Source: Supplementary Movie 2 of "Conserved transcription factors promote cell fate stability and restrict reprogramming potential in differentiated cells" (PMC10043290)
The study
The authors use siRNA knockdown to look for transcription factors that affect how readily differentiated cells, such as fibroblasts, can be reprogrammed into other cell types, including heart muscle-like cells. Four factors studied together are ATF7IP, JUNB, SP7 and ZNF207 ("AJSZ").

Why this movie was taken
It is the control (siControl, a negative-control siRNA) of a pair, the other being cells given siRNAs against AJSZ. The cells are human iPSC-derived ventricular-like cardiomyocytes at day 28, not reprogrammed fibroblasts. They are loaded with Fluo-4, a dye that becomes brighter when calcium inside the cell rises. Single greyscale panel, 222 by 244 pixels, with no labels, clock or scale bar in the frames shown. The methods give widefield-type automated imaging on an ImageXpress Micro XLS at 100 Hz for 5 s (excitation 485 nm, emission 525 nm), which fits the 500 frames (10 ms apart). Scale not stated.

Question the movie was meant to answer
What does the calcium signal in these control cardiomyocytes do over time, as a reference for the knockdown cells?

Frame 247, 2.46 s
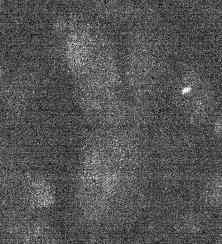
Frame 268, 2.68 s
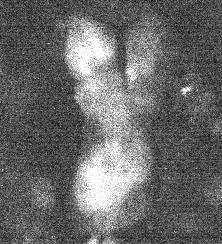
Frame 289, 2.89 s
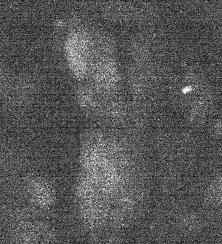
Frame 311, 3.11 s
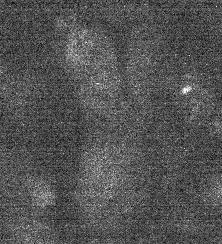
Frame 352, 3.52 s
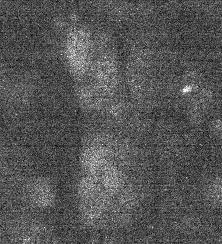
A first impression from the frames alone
One small cell tip raises its calcium before the network's beats and also flashes earlier in diastole. Seen: the tip is raised while the upper group is still at rest (0.71, 2.57, 3.85 s). The notes put the lead of this cell over the shared upstroke at about 0.06-0.19 s for every beat after the first. Separate brief brightenings occur at the tip near 2.42, 3.74 and 4.28-4.33 s, and near 3.79 s at a second site just below it. Established: local diastolic calcium release that drives sodium-calcium exchange current is a known pacemaking mechanism in sinoatrial cells. Inference: cells described as ventricular-like may be led by a subcellular calcium hot spot. Slow calcium entry during depolarisation, a leaky store, or a pacemaker outside the field would look similar.

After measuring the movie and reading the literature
One heart cell's calcium rises before each beat
In one small group of lab-grown human heart cells, calcium in a dim cell starts creeping up about a fifth of a second before each of the seven beats that could be tested, with occasional brief local flashes, and that cell fires a few milliseconds before its brighter neighbours, although the movie cannot show that it causes the beat.

Neither cause nor mechanism can be tested here: there is no voltage, drug or ablation, and the early calcium rise does not predict beat interval in either cardiomyocyte movie. What follows is about place and timing.

Most heart muscle cells rest until a neighbour excites them; a pacemaking cell drifts toward its own threshold, in sinoatrial cells helped by small local calcium releases. The first reader proposed that one cell's tip plays this role in a cluster of ventricular-like human iPSC-cardiomyocytes.

The rise is real. Before seven of seven beats with a full preceding rest, the tip climbs 12-20 grey levels while the upper group stays below its early-diastolic level. It begins 160-250 ms before the upstroke, against 40-60 ms in the upper group, and correcting for decay does not reveal a comparable rise in the bright groups. Late-diastolic movement is at most 0.2 pixel and background is flat. Three of the four flash times named are clear (2.41, 3.73 and 3.79 s), and on a blind grid the most fluctuating boxes all lie at the tip or the site below it; the 4.3 s event is weak.

The location needs correcting. The whole cell rises by the same fraction of its transient, and a weaker rise runs down the right edge. Timed from just before the upstroke, cell body and tip each precede both bright groups in eight of eight beats, by 2-7 ms on average. They cannot be separated from each other or from the lower right edge, which another timing measure puts first. So this cell is on the early side of the cluster; a unique leader is not shown.

Regions with a larger rise fire earlier, measured in separate beats, in three of four islands: this cluster (r about -0.6) and two in the knockdown movie (left about -0.6, right -0.8 to -0.9). The fourth, cut by the frame, shows no such link. In the right island slow decay in one cell may produce the effect. The knockdown movie's most vigorous flashing spot mostly trails its rising neighbour: a calcium hot spot alone does not identify a pacemaker.

The best reading is an early-firing cell with a diastolic calcium rise that includes some local release. Slow calcium entry, a leaky follower and a leader elsewhere remain open. The paper shows only duration, beat rate and example traces. Repeating sparks and local-release automaticity are known in these cells; only the spatial example is new. Simultaneous voltage and calcium imaging, with ryanodine and ablation of the early cell versus the flashing site, would decide.

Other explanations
1) Slow calcium entry (T- or L-type) during diastolic depolarisation, flashes triggered by it or incidental. For: smooth rise over the whole cell at the tip's fraction, and only three clear flashes in seven diastoles, too few to show they make up the ramp. Against as sole cause: discrete events at fixed sites. PMC3567046 reports most sparks in these cells are L-type dependent, so the two can coexist. About 0.3 as sole cause.
2) Leaky or overloaded store in a follower cell. For: no interval correlation in 2 of 2 movies; Movie 3's spot flashes most but trails. Against: early firing in 8 of 8 beats. About 0.2.
3) Pacemaker elsewhere: outside the field, out of focus, or in the lower right edge, which is not separable in time from this cell and is first by dF/dt centroid. About 0.3; partly compatible with the main reading.
4) Faster calcium removal exposes the rise here and hides it in the bright groups. For: half-widths 96-97 vs 114-143 ms. Against: decay-corrected rise is nearly zero in the bright groups. Minor for the main cluster; could explain Movie 3's right island.
5) Early firing is a measuring effect of the foot. The lead survives timing from the pre-upstroke level but is only 2-7 ms. About 0.1.
6) Movement, focus, noise, scatter: against, checks. <0.03.

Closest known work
NEAREST OPENED: PMC3567046: calcium sparks in hiPSC-cardiomyocytes, repeating at the same sites, mostly L-type dependent. Same: repeated local events in the same kind of cell. Differs: confocal; those sparks were not associated with transients; no cell-to-cell firing order in the passages read.
PMC13466060 (opened): states that local calcium releases couple the calcium and membrane clocks in hiPSC-cardiomyocytes, citing Mazgaoker et al. 2023 J Gen Physiol, which I searched for and did not find in the open collection, so the most direct paper is unread.
PMC9780451 (opened): sinoatrial tissue summary and model in which some cells' local releases precede transients in adjacent cells. Differs: native node and simulation; the releasing cells do not fire themselves.
PMC6042741 (opened) and PMC10255768 (opened): organelle calcium and automaticity in stem-cell-derived ventricular cells; no spatial lead in the passages read.
PMC9583221 (opened): leading end of composite engineered tissue; optical mapping, not subcellular calcium.
PMC3695077, PMC5612473 (abstracts only): local diastolic releases in single sinoatrial cells.
LEFT AS NEW: only the spatial example, that is, rise and firing order compared cell by cell in small hiPSC-cardiomyocyte clusters, and a flashing site that does not lead.

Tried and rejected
Against the reading: rise vs interval not predictive in either movie; corner island shows no link (r 0.10, 0.36); cell vs lower right edge and body vs tip not separable, and dF/dt centroid puts lower right first; tip and body fluctuations uncorrelated (r = -0.006), so flashes are not shared across the cell that rises; Movie 3's flashing spot mostly trails; the 4.3 s flash is weak.
Method: the first blind event search was dominated by frame-wide noise (frames 119-120) with comparable negative excursions (minimum z -5.8) and was dropped for fixed boxes with an out-of-cell null. A lag-autocorrelation map was weak, its highest maxima at the same two sites. Half-rise including the foot (r = -0.68 main, -0.85 Movie 3) overstated the link; timing from the pre-upstroke level gives -0.60 and -0.62, dF/dt centroid -0.56 and -0.48. Movie 3's right island and corner were re-mapped with their own triggers, because the islands are offset in time. Pixels are not independent; block values given.

